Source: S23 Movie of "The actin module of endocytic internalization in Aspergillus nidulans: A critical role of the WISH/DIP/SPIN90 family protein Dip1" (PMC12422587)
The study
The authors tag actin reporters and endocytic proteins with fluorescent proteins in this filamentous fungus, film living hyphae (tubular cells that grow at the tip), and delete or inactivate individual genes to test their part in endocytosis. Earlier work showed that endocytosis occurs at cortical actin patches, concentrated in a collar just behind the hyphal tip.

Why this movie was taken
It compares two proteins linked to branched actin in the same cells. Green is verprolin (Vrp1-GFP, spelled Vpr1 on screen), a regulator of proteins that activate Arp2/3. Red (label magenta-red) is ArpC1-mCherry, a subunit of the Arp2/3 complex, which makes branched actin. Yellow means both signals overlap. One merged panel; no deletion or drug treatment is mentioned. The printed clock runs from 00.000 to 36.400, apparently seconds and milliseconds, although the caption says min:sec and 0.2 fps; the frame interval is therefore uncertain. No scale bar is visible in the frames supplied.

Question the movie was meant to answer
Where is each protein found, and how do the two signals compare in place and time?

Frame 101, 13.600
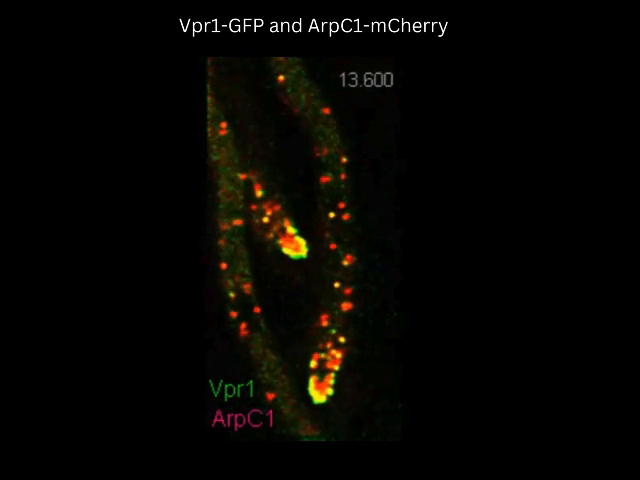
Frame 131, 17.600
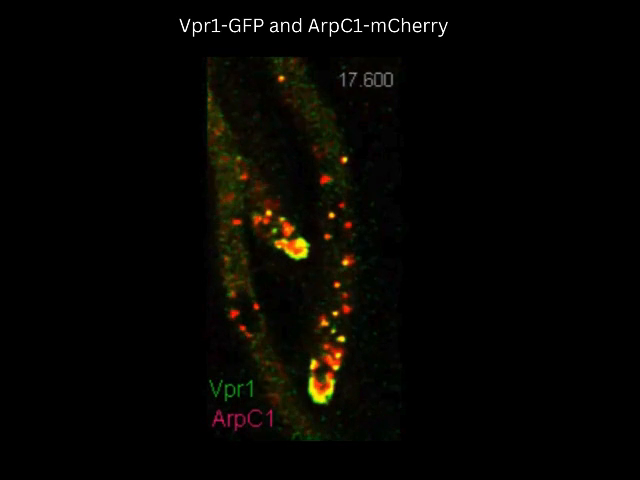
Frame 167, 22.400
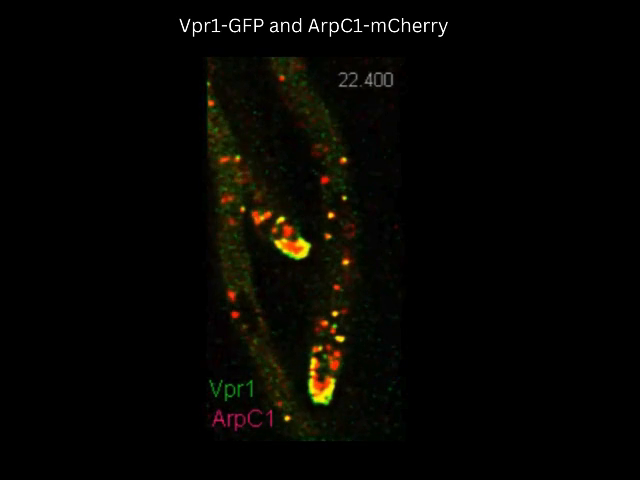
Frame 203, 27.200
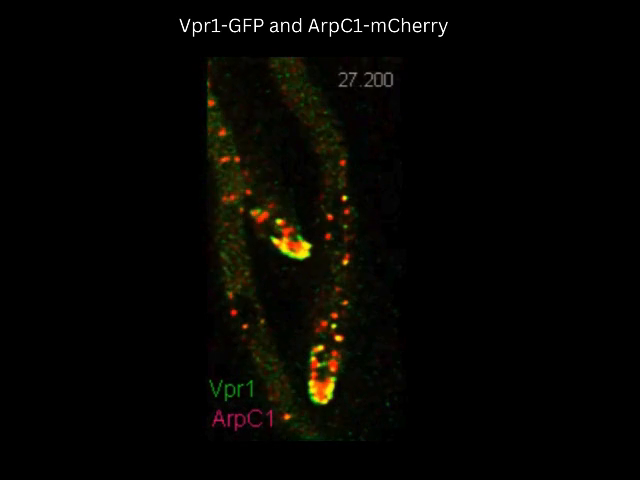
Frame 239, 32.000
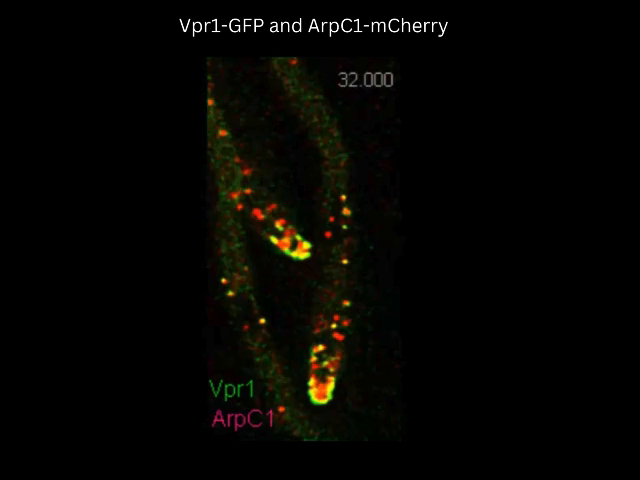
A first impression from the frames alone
Vrp1 can wait at the cortex for many seconds before appreciable ArpC1 arrives. Seen: Vrp1-rich spots wait from 15.600 to about 20.800 behind the short tip, from about 12.000 to 21.600 near the long tip, and from 26.400 to about 34.400 on the outer side, while other starts gain ArpC1 within about 1.5 units. All three examples eventually gain ArpC1. Established from yeast work already cited in the notes: actin assembly begins after WASP and WIP/Vrp1 reach a threshold. Inference: a gate other than Vrp1 arrival sets commitment, perhaps cargo loading, WASP level, inhibitor removal or a myosin-I partner. The delayed spots differ enough to suggest two populations, but few were followed.

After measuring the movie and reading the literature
A few endocytic sites gain Arp2/3 late
At nearly all of 28 endocytic sites followed in this fungus, verprolin and the actin-branching Arp2/3 complex built up within about two seconds of each other, but at one site verprolin was bright for about five seconds before Arp2/3 rose clearly, and at another Arp2/3 stayed dim and rose slowly.

Verprolin (Vrp1) helps switch on Arp2/3, which branches actin at endocytic sites. The first reader saw three places where Vrp1 seemed to wait many seconds for ArpC1, and proposed a gate and two populations of sites.

The tests for two populations and for a hold came out against the proposal. I followed 28 green spots with clean starts. At a fixed red brightness, the median delay was 0.8 s with a tail to 8.4 s, and a two-group fit wins. But the late sites are mostly the dim-red ones. Once each signal is scaled to its own plateau, the median lag is 0.0 s, one group fits better, and only 1 of 28 sites lags by 4 s or more at half-plateau. At 4 of 28, ArpC1 leads by about 2 s. Delayed sites did not keep Vrp1 longer.

The three named spots are real, sharp and green-rich, but they differ. The outer-edge site (B) is the best case: red stays at a level that green bleed-through could explain for about 5 s, then steps up near 32. Its Vrp1 also grows at that moment, and the film ends before it finishes. At the long-tip site (A), weak red climbs with green almost from the start and becomes strong late; it lags by 2.4 s at half-plateau and 5.2 s at 70%. The short-tip site (C) has intermediate red throughout and a red neighbour, so it was not counted.

One result favours the reader: in late sites Vrp1 was already near its plateau when ArpC1 became strong, while fast sites did so with less Vrp1. It rests on the same biased threshold. Bleed-through was not controlled; if present, true waits are longer. WASP, cargo, myosin and Dip1 were not imaged, so no cause can be named. S22 shows ArpC1 alone and cannot test the delay.

The paper says Vrp1 is recruited with ArpC1, and its one dual-colour kymograph shows them starting together (Fig 12D). My counts mostly agree. The nearest known work finds Vrp1 and WASP leading actin in budding yeast, with onset near 70-80% of their maximum; in fission yeast WASP and actin co-assemble. What is left as new is one late site and one slow site in A. nidulans.

The deciding test is raw two-channel data with a single-colour control, measuring own-plateau lags at hundreds of edge-on sites, with and without Dip1.

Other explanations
1. A rare real pause, with a step other than Vrp1 arrival (for example seeding by Dip1 or a stray filament) setting onset. For: B, where bleed-corrected red stays near zero for about 4-5 s and then steps up. Against: 1 of 28 sites, cut off by the end of the film; no longer Vrp1 residence overall. About 20%.
2. A Vrp1/WASP threshold as in budding yeast. For: at A and B red rises as green nears its plateau. Against: fast sites with less Vrp1 gain ArpC1 at once, and at 4 of 28 sites ArpC1 leads. About 10%; it overlaps with 1.
3. Focus or chromatic depth: patches on upper or lower cortex look greener until in focus. For: A and C are not clearly at the edge. Against: B is on the in-focus outer edge and spots are sharp. About 5% as the whole cause, more likely as a contributor at A and C.
4. A second ArpC1 patch arriving on an older Vrp1 spot. For: A is crowded and a new green spot appears 5 px away at 21.6. Against: red grows in place. Under 5%.
5. Codec mixing, drift, camera offset: rejected as causes. Bleed-through is not excluded; it would make early faint red false and lengthen the true wait, favouring the first reader.

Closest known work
NEAREST: PMC5559269 (Sun 2017, passages read): in budding yeast Vrp1/WIP and Las17/WASP accumulate first and actin starts when they reach 70-80% of maximum, whatever their lifetime. Same: Vrp1 can precede actin machinery. Differs: species, Abp1 instead of ArpC1, and there the lead is the rule. Left as new: one late site, and one slow site, among 28 in A. nidulans.
PMC13715591 (J Cell Biol 2026, passages read): WASP leads actin by 15-20 s in S. cerevisiae and U. maydis but co-assembles in S. pombe; loss of Dip1/Ldb17 makes onset late and apparently random. Differs: mutants, no Vrp1-ArpC1 delays seen.
PMC7707826 (passages read): Wsp1 and Dip1 arrive about 2 s before actin in fission yeast; similar to the short lags here.
PMC6908435, PMC10011730 (abstract openings only): WASP threshold of about 70 molecules; SH3 control of Las17-Vrp1.
No A. nidulans report of Vrp1-to-ArpC1 delays turned up in the searches.

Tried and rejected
Codec leakage, drift, channel offset and repeated frames as causes. Two populations: supported only by fixed thresholds, lost on scaling to own plateau. Slow Vrp1 build-up as the sole cause (rho 0.24, p 0.22). First half-maximum analysis was unstable at crowded sites, so clean sites were selected and then re-scaled. The 7.6 s case at (324,364) was dropped as crowded. S22 slow risers not accepted as replication. My first reading, a thin tail of several waiting sites, was narrowed after a check.

